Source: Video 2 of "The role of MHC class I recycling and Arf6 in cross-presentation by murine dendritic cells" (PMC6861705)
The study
The authors examine how MHC class I molecules move through the endocytic pathway of mouse dendritic cells, and test what the small GTPase Arf6 does in this traffic and in cross-presentation of several forms of antigen.

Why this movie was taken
It is part of live imaging of how incoming antigen and Arf6 behave in the same cells. Cells of the mouse dendritic line DC2.4 express Arf6-mCherry (red), introduced by lentivirus; Arf6 was already reported near the plasma membrane and in an internal structure. They are given immune complexes of anti-ovalbumin antibody and DQ-OVA (green), a self-quenched ovalbumin that becomes brighter when degraded. Single panel, one optical plane, 37°C, one image every 30 s; the printed clock runs from 00:00 to 25:30 min:sec. Whether 00:00 is the moment of adding the complexes is not stated. No scale bar is shown.

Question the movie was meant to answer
Do immune complexes and Arf6 come into contact in these cells, and if so where and when?

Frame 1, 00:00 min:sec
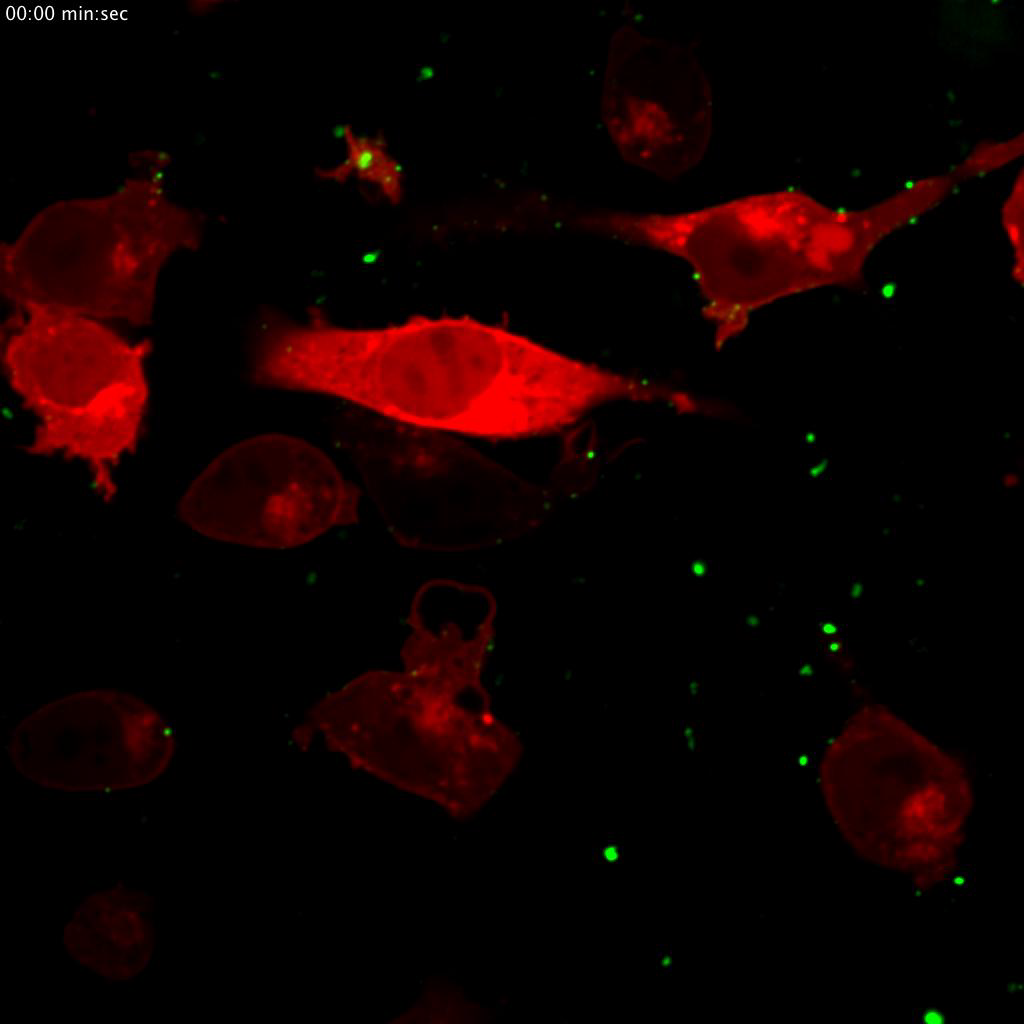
These dendritic cells capture antigen and sort it between degradation and presentation. Immune complexes normally bind Fcγ receptors, which cluster and drive actin-dependent uptake into endosomes. Arf6, a GTPase that switches between GDP- and GTP-bound states, is known from other cells to control cortical actin and the recycling of clathrin-independent cargo, including MHC class I, to the surface. The movie asks whether incoming antigen meets Arf6 membranes at the surface, in new endosomes or in the internal store.

At 00:00 the cells are mostly at the binding stage. Small complexes dot cell margins, processes and ruffles, many others lie free between cells, and few sit deep in cell bodies. Arf6-mCherry outlines the plasma membrane and fills a patch beside the nucleus, probably the recycling compartment. Expression varies widely; the brightest cell also has diffuse signal in cytoplasm and nucleus, perhaps excess protein not bound to membrane. One cell raises a large Arf6-lined loop, probably a ruffle or forming macropinocytic cup, with a dark vacuole near its base. Complexes already overlap Arf6 in a ruffle of the elongated upper cell and in a small spiky cell profile, though one plane cannot separate attached from internalised. Free complexes already fluoresce, so brightness alone does not prove degradation.

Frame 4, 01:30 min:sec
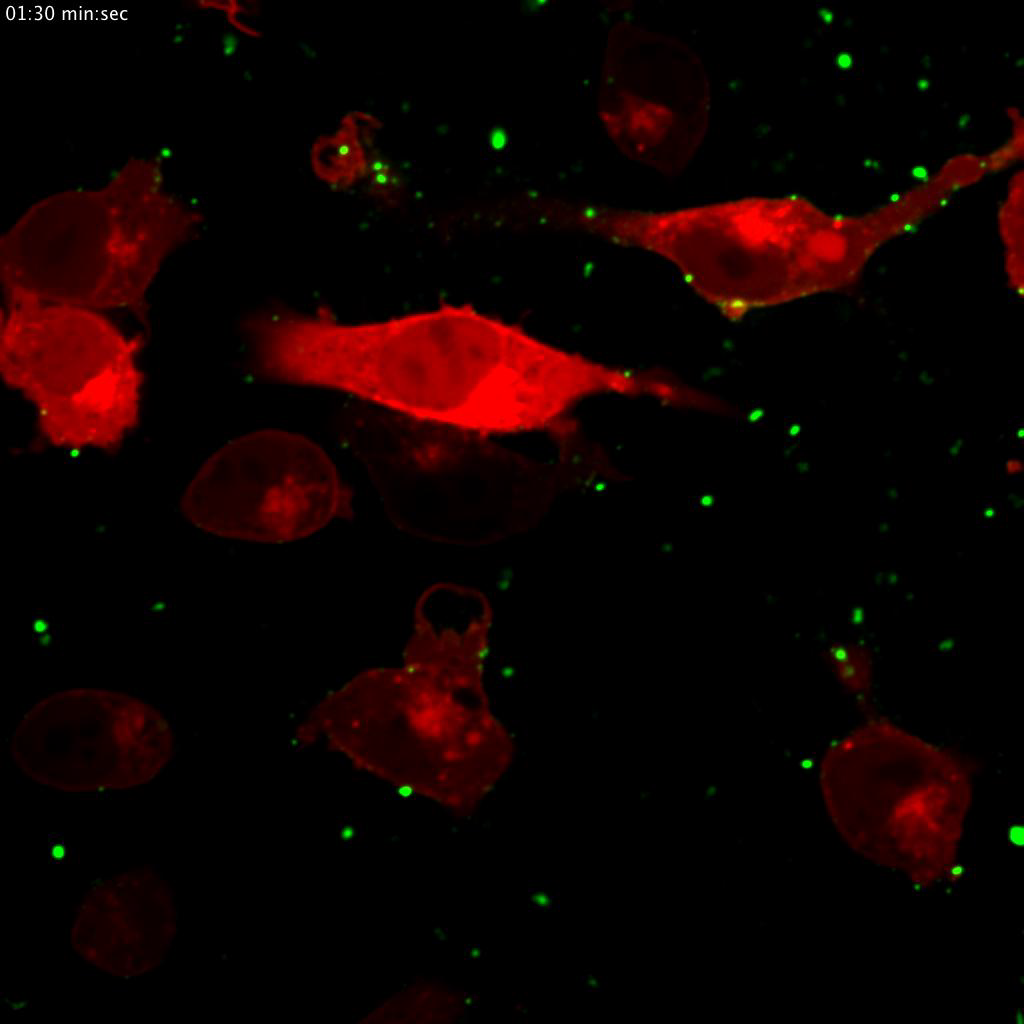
The cells' actively remodelling edges now handle the bound complexes, and contact with Arf6 is still at the periphery. The small spiky profile reshapes fastest: by 01:00 its Arf6-lined membrane has curled into a ring with a complex at the rim, and by 01:30 the ring is smaller, with the complex still on it. This is probably a ruffle folding into a cup or young macropinosome, although one plane cannot show whether it has sealed.

The elongated upper cell pulls in its lower ruffle, and the scattered complexes there gather into an Arf6-overlapping patch at the cell margin, as expected if actin flow carries clustered receptors inward. The lower-right cell's process also becomes clearer, with complexes on its Arf6 membrane.

Free complexes change position between frames, whereas many at cell edges stay put, supporting attachment. The juxtanuclear Arf6 stores remain without obvious antigen. The large loop barely changes, making a rapidly closing cup less likely than I suggested.

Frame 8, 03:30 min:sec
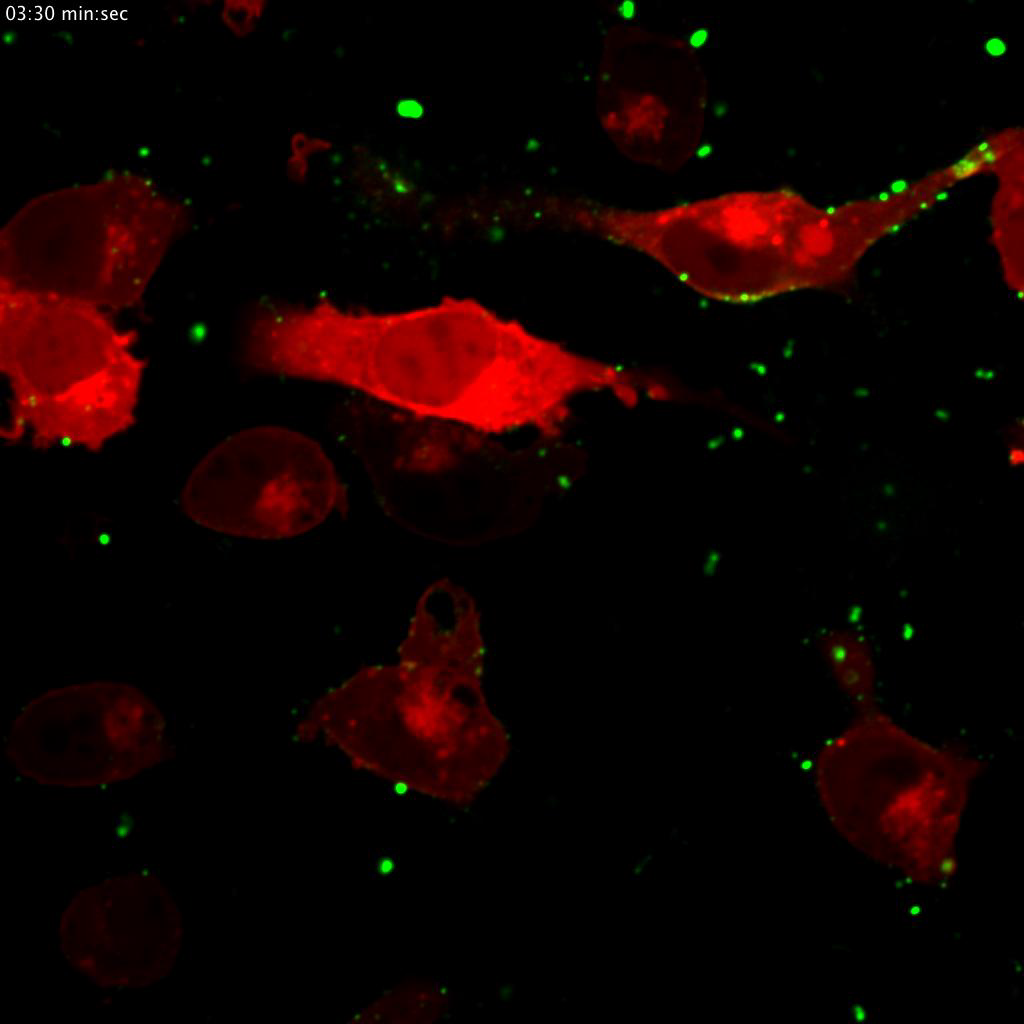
The cells are moving from holding complexes at the surface to what looks like the first uptake, and Arf6 is present where this occurs. At the lower corner of the lower-right cell, a bright complex on the margin becomes a dimmer spot overlapping Arf6 just inside the outline from about 02:00 onward, probably a new endosome. That cell's process broadens and shows a small ring with antigen signal, perhaps a vesicle.

The elongated cell finishes flattening its ruffle by 02:30, leaving complexes strung along Arf6-positive membrane; others collect in its process near the neighbouring cell. The central cell's large loop now narrows, mostly after 02:30, so it is closing slowly rather than staying static.

The spiky profile's ring fills in by 02:00 and then fades, leaving only a fragment, so my young-macropinosome reading is weakened: a ruffle collapsing or leaving the plane fits better. A few faint puncta lie near the upper-left cell's Arf6 store, but obvious delivery there is still lacking.

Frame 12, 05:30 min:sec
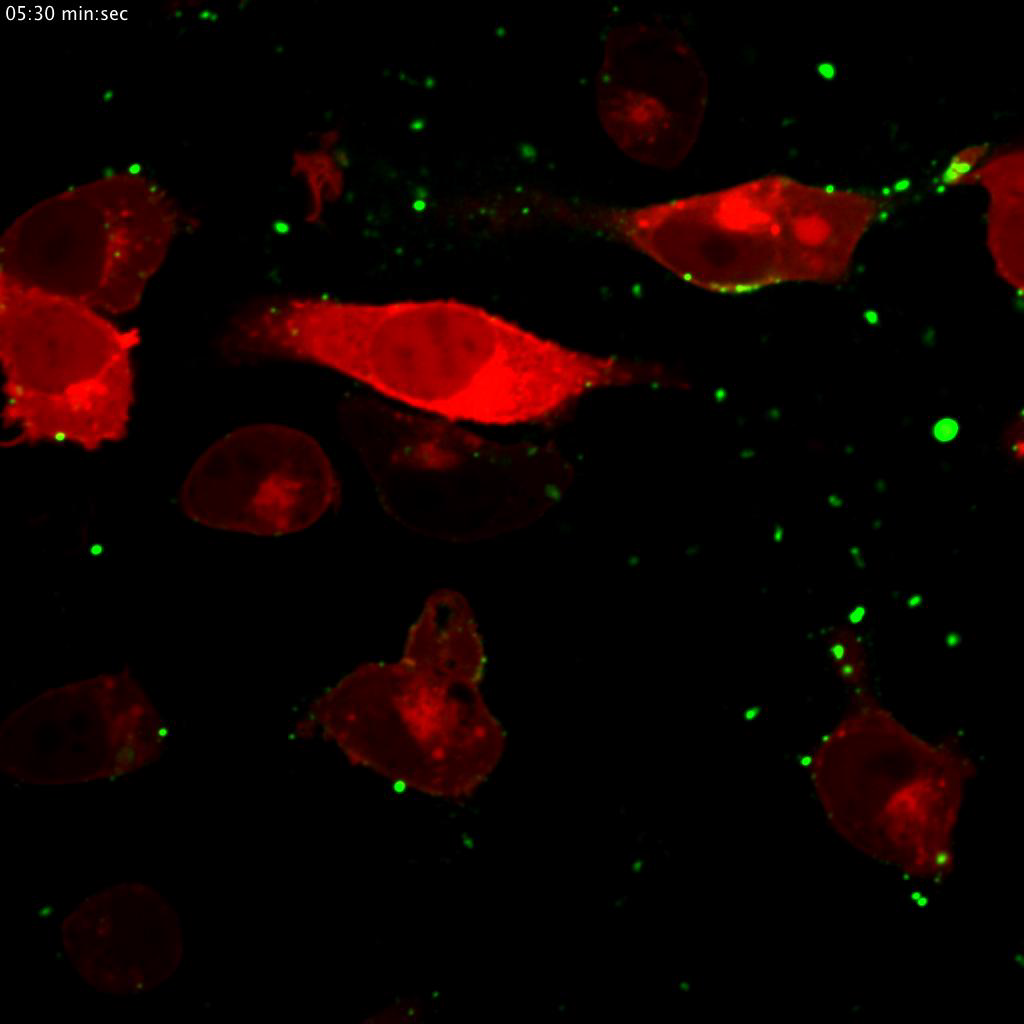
The cells are now pulling in their processes and gathering the attached complexes, and Arf6 membrane stays with that cargo. The elongated cell's process toward its neighbour thins steadily, and by 05:00 the cell body ends in a blunt edge. Its complexes barely move, so a thin or out-of-plane strand probably still holds them. At its far end and along the lower cell margin, separate complexes merge into brighter patches overlapping Arf6, more consistent with receptor clustering than with degradation.

In the lower-right cell the corner spot persists and brightens just inside the outline, which supports uptake. Dequenching is possible, but a shift in focus would look the same. The process narrows, and its ringlike signal becomes a compact punctum.

The central cell's loop keeps closing to a small lumen, with complexes along its Arf6-lined margin. In the dim left cell a faint spot appears near the Arf6 store by 05:30, possibly an endosome; clear delivery to the internal stores is still not visible.

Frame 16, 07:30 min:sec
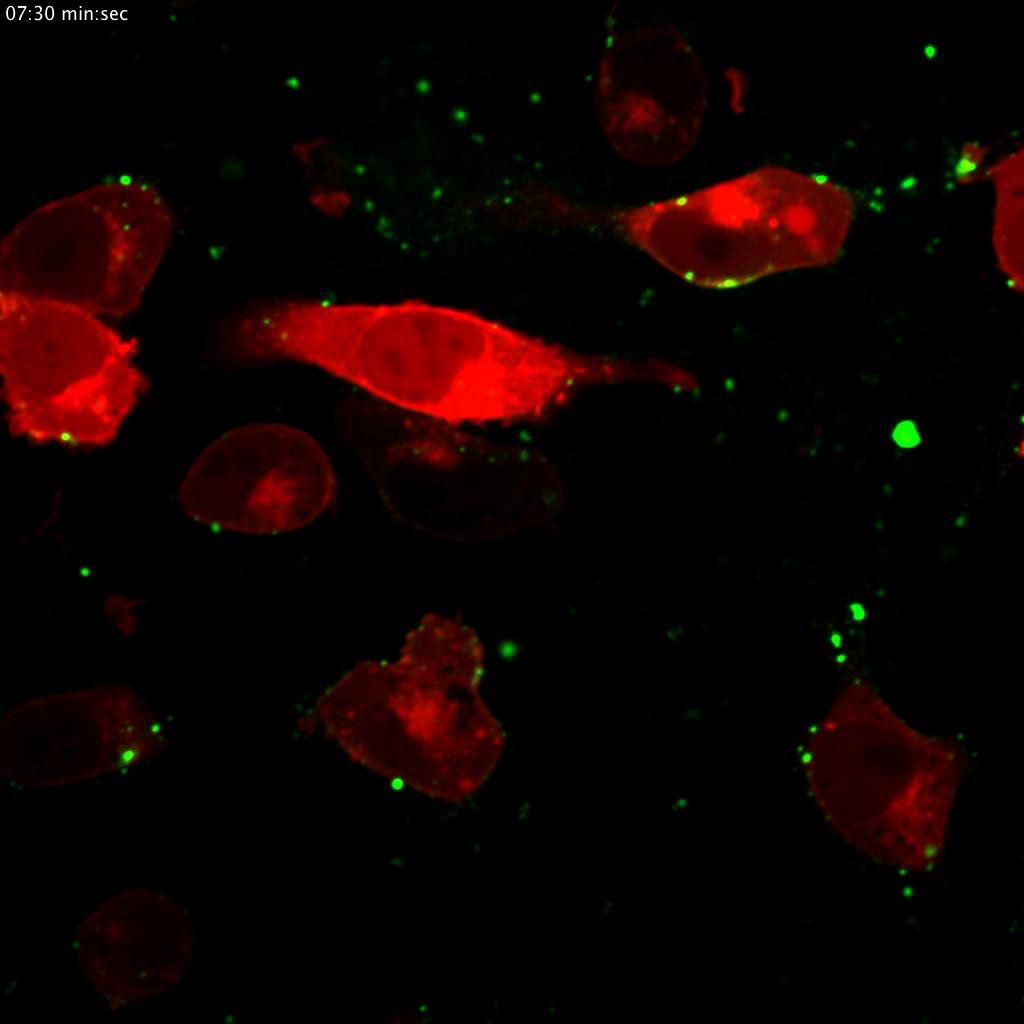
The cells now bring antigen closer to their internal Arf6 membranes, while much of the cargo still sits on the surface. The clearest case is the dim lower-left cell: its faint spot beside the Arf6 store grows into a bright, compact signal by 07:00 and stays bright at 07:30. This is probably an endosome gaining cargo or dequenching DQ-OVA, though movement into focus is not excluded. The upper-left cell also shows more small puncta near its store.

In the elongated cell, the lower patch persists, and an Arf6-overlapping complex appears on the opposite margin by 06:30, then lies nearer the store at 07:00, perhaps carried along the cortex.

The central cell's loop loses its lumen by 06:30 and settles into a solid lobe without an obvious antigen-filled vesicle, so ruffle collapse fits better than productive macropinocytosis; complexes on one flank of the lobe now overlap Arf6. The lower-right cell's process disappears from the plane, leaving complexes behind. Its corner spot is at its brightest from 06:00 to 07:00 and halves at 07:30. A drop that abrupt suggests a change of focus or position, so brightness here is a poor measure of dequenching. Meanwhile, the brightest cell's process becomes more distinct, with complexes at its tip.

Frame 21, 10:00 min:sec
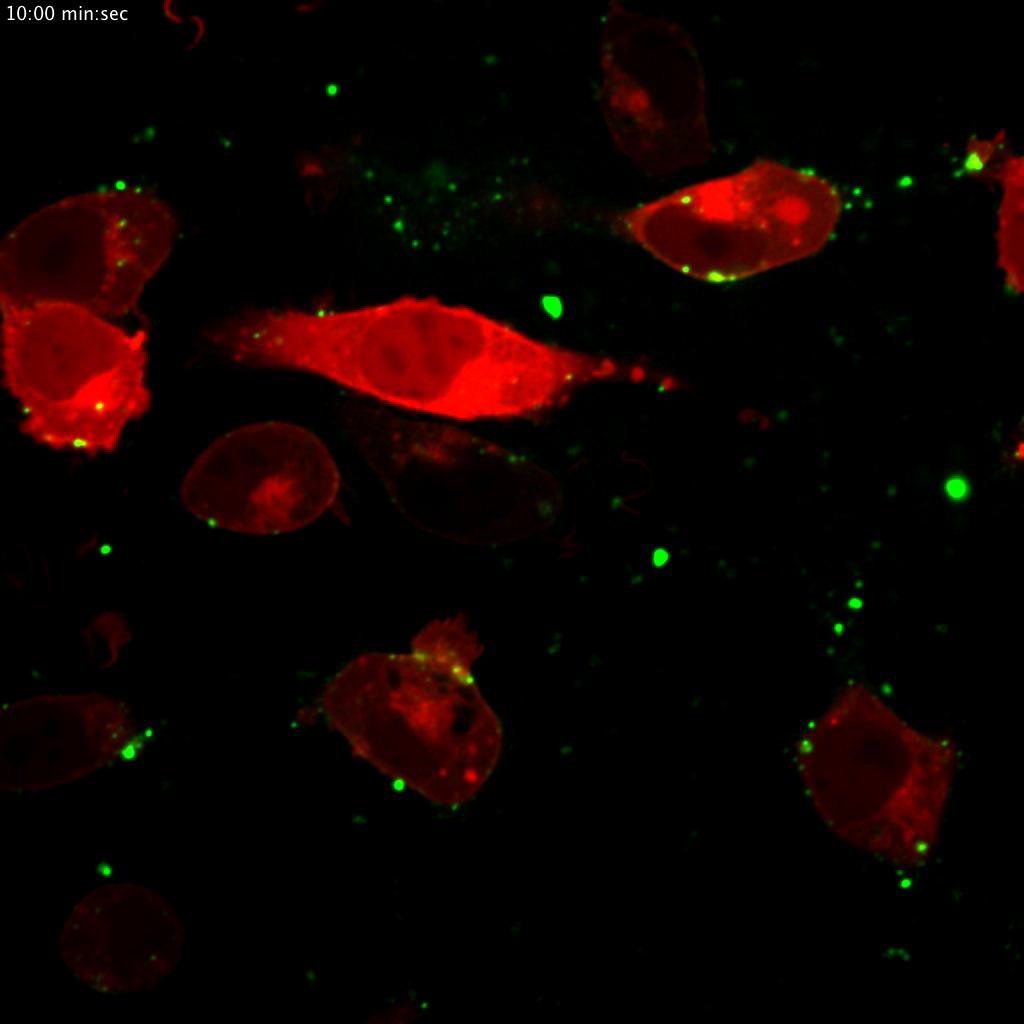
The central cell now makes the largest antigen-Arf6 contact in the field, and antigen also reaches an internal Arf6 compartment. As the central lobe reshapes into a fringed ruffle, complexes crowd onto its Arf6-rich flank and base: the overlapping area grows about sevenfold and the antigen signal about threefold between 07:30 and 09:30. Receptor clustering swept in by folding membrane would explain that speed, with uptake possible. Dark vacuoles enlarge or enter the plane nearby without obvious antigen, so fluid uptake remains possible but carries no visible complexes.

In the spiky cell beneath the upper-left cell, a punctum appears over the bright juxtanuclear store at 08:30 and is still there at 10:00, while other complexes stay along the lower margin. It is probably a new endosome, but no inward path is seen and it could have entered the plane. Puncta also become more distinct around the upper-left cell's store.

One correction: the dim lower-left cell's bright cluster now lies at the edge of a retracted outline, so it may be surface-bound rather than endosomal; only smaller puncta lie inside, over its store.

The elongated cell keeps its marginal patch. The brightest cell's process beads into Arf6-rich swellings from about 09:30, probably while thinning or retracting.

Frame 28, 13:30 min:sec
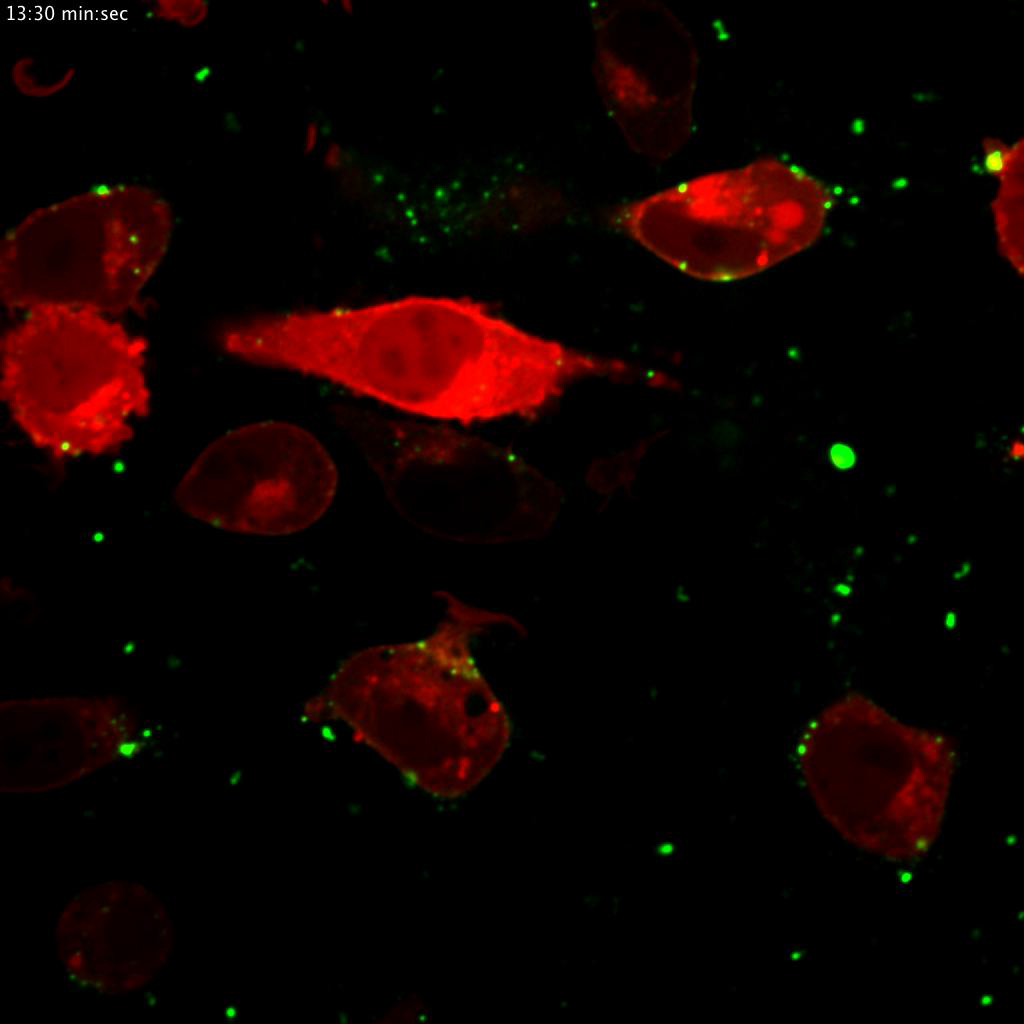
The cells are now reorganising Arf6 membranes inside and at the cortex, while most antigen stays near the surface. The central cell changes its hold on the large complex attached to its lower margin since 00:30: at 10:30 this complex abruptly dims and blurs, and it stays overlapping the Arf6 outline through 13:30. Membrane wrapping or partial uptake could do this; so could a shift out of focus. Around the cell's ruffle, which splays into thin sheets, the overlapping antigen becomes hazier and stays crowded at the base. A nearby vacuole becomes rounder but lacks obvious antigen.

In the elongated upper cell, Arf6-rich bodies appear beside the rounded store from about 12:00, and by 13:30 one lies near the lower membrane. These are probably recycling endosomes moving outward, although membrane entering the plane is possible. They carry no obvious antigen, and the marginal patch shrinks and dims.

In the spiky cell, the punctum over the store lasts until 12:00, then leaves the plane or the store. That cell meanwhile rounds up and its edge breaks into blunt blebs by 13:30. The upper-left cell keeps distinct puncta beside its store, and small puncta lie over the dim lower-left cell's store.

The brightest cell's process stays extended, which weakens my retraction reading.

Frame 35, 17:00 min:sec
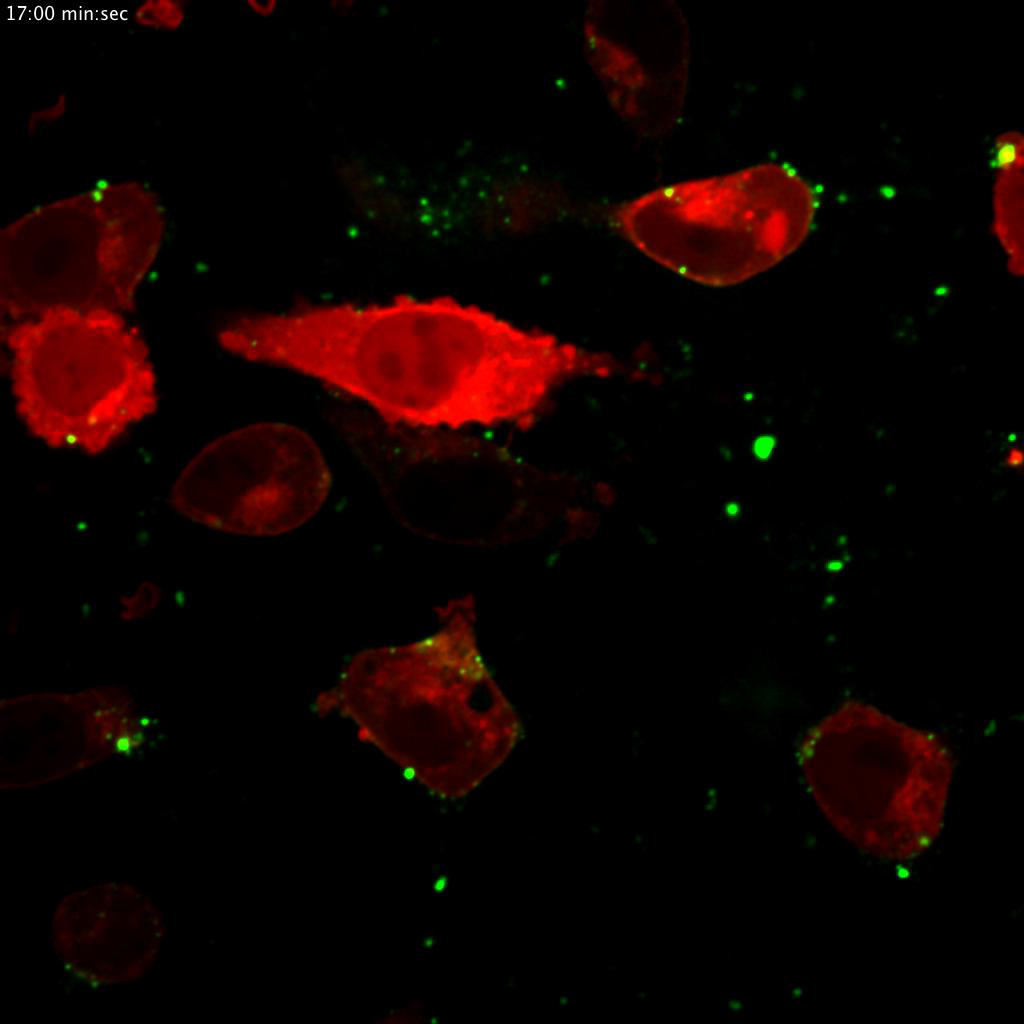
The cells keep concentrating complexes on cortical Arf6 membrane, while contacts with the internal stores come and go. In the lower-right cell, a row of separate complexes along one flank draws together into a patch overlapping Arf6 by 17:00. Receptor clustering or early uptake would explain this, and the spot inside its corner also persists.

The upper-left cell's puncta beside its store, which I called the steadier case, are gone from the plane by 17:00. In the spiky cell, a small overlap with the juxtanuclear store reappears at 16:00 and persists to 17:00, though neither identity nor fusion can be judged. Its edge is now ringed with blebs, which speaks of a cortex detaching or contracting rather than ordinary ruffling.

In the elongated cell, the Arf6 bodies near the lower membrane disappear and the nearby antigen patch fades, while its upper spot stays fixed on the cortex.

The central cell draws its ruffle into a short stub, with hazy and punctate antigen overlapping Arf6 at the base and none obvious in the vacuole. Its lower-margin complex regains full brightness at 14:00, in the same place and within one 30 s step. That is too abrupt for steady dequenching and shows that it was still near the surface. The brightest cell's process thins and fragments by 17:00, making retraction plausible again.

